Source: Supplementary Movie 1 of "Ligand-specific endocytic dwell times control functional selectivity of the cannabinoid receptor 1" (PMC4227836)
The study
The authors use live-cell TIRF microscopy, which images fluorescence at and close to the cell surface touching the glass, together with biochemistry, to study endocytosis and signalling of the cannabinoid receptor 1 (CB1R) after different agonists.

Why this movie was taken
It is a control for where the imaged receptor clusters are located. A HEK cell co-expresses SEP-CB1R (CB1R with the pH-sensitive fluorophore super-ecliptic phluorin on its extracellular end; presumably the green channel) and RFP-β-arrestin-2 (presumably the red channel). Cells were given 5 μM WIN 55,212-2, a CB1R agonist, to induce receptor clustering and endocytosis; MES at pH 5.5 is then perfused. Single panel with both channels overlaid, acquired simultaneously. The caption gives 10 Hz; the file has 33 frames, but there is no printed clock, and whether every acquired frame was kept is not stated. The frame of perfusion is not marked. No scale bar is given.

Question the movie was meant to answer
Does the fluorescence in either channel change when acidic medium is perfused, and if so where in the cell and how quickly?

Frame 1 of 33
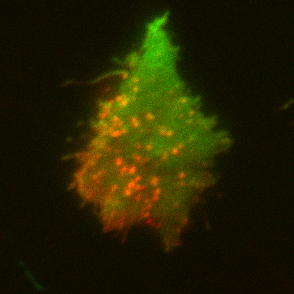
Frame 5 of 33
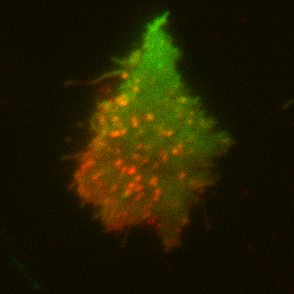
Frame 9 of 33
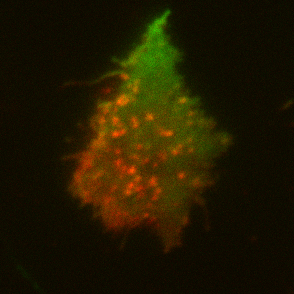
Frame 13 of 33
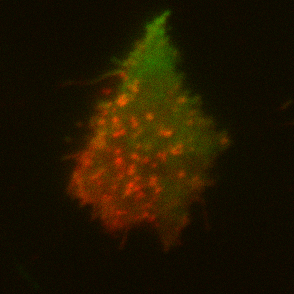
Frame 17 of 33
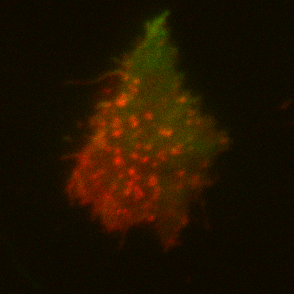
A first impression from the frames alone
SEP is lost in two phases, a long staggered decline followed by a one-frame step. The frames show SEP-CB1R fading from the start, first at the broad end and later in the tapered end, with most of it gone before the abrupt fall between frames 19 and 20. Arrestin does not follow. A simple switch to pH 5.5 should give one quick drop, because SEP responds to pH almost at once. Slow mixing followed by the main acid front is one inference. Another is that the early phase includes real removal of agonist-bound receptor into acidifying endosomes, with only the step being the acid test; unequal bleaching is a third. The choice changes how much of the loss the control can credit to surface quenching.

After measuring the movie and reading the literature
Slow acid dimming with one unexplained jump
In this one cell the green receptor tag dims gradually, most simply because acid reaches it slowly, and the extra drop at frame 20 is more likely a jump in the recording than a second biological step, though that could not be proved.

No timestamps, bath pH record, neutral-perfusion control or recovery at pH 7.4 are available, so the causes below are inferred from one cell in one movie.

What is seen: surface receptor signal (green) fades from frame 1, losing 66% by frame 19, then drops to 0.61 of its value in one frame. The drop is present in 27 of 27 interior tiles. Much of the broad end leads the taper by 2-4 frames, but all bands reach 30% almost together. So the reader's frames and amounts are right; the long-lasting stagger is not.

The slow fade is best explained by gradual acid exchange (about 80%). Receptor spots, diffuse membrane, one whisker and two off-cell fragments all fade. Endocytosis as the main cause is far too slow: the companion movie, with agonist and no acid, loses about 32% in 30 minutes, and the paper gives a time constant of 14-18 minutes; here two thirds goes in under a minute, even at 3 seconds per frame. Bleaching is disfavoured by the same movie and by an accelerating rate, but only if illumination was as stated. The expectation of one quick drop is wrong: in the nearest paper I opened, acid quenching took 13 seconds and followed bath exchange.

The step is less certain. A recording discontinuity is favoured (about 60%). Red structure breaks, brightens 15% and sharpens one frame later; a second break at 28-29 affects both channels; the whole-cell log decline resumes at 0.083 per frame against 0.080 before. Green structure shifts toward the new red image at frame 20 (29 of 40 tiles, bootstrap interval above zero). Against this, red does not change at 19-20 itself, so a channel offset must be assumed, although the caption says simultaneous and both channels change together at 28-29. Green 20's direct preference for red 21 is not significant. Only 11 of 27 tiles decay as fast after the step, and estimates of missing time range widely. A real surge of acid remains possible (about 30%).

The source paper already plots the gradual fall and shows this cell's kymograph with the breaks, uncommented. Its acid bar begins near frame 12, when 44% of green has gone, whereas its graph shows a flat baseline before acid. The 10 Hz label also conflicts with Methods and both panels. These affect timing. Green ends at 6% of its start, consistent with mostly acid-accessible receptor, but without recovery that is not proof.

Verdict: an ordinary acid control with an unexplained, probably technical jump. Low interest.

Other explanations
1. Step is a real surge of acid (about 30%). For: present in 27 of 27 tiles, SEP only, red unchanged 19->20; 16 of 27 tiles slow afterwards and absolute slope falls; flow could also disturb focus one frame later. Against: no plateau follows, and an unexplained two-channel break recurs at 29.
2. Early phase mainly endocytosis into acidifying endosomes (about 4%). For: agonist present; loss starts before the annotated acid bar. Against: Movie 2 (1 cell/field) loses about 32% in 30 min (94.9->64.3); Fig 1f tau 14-18 min (n=5 cells); here 66% in 18 intervals, <=54 s even at 3 s; diffuse membrane fades like spots. Small contribution untested.
3. Photobleaching as main early cause (about 10%). For: fade starts at frame 1, off-cell fragments fade too, loss precedes the annotated acid bar. Against: Movie 2 loses about 32% over 600 frames including endocytosis; rate here accelerates 0.041->0.080. Constant settings are stated but continuous illumination in this movie cannot be excluded.
4. Defocus as main cause of the slow decline (about 5%). For: red sharpness drifts 0.107->0.091. Against: red falls 13% while green falls 66%.
5. Green laser step at 20 (about 10%). For: uniform, green only, background also steps 10.4->9.5. Against: green structure also shifts and red changes next frame.

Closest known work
Nearest opened: PMC2794868 (Khiroug 2009). Same: acid quench of a pHluorin receptor in TIRF is gradual (tau 13.4 s), follows bath exchange (22 s), and is biphasic. Differs: neurons, GluR-A; their later phase is slower (69 s, intracellular acidification), not an abrupt step; recovery at pH 7.4 shown.
PMC4227836 (source; opened): plots the gradual quench; kymograph shows but does not discuss the break.
PMC11306342 (CB1R internalization assay) and PMC4117485 (synapto-pHluorin pH cycling): not opened, search hits only.
Left as new: no biology; only the unexplained frame-20 step and the mismatch in acid timing between Supp Fig 1 panels and the movie.

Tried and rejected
Direct claim that green 20 and red 20 lie on opposite sides of a break: weakened, since the preference is not significant (0.017, CI -0.023 to 0.056), only the change from green 19 is. Claim of identical kinetics across the step: narrowed to the whole-cell average, 11 of 27 tiles. Dropped time alone: does not explain red sharpening. Drift at frame 20: shifts <=0.3 px. Saturation: at most 2 green pixels over 250. Spot-specific loss: none. True frame interval from Movie 2 decorrelation: different cell, rejected as quantitative. Supp Fig 1B matched to a region: post hoc, values read by eye.

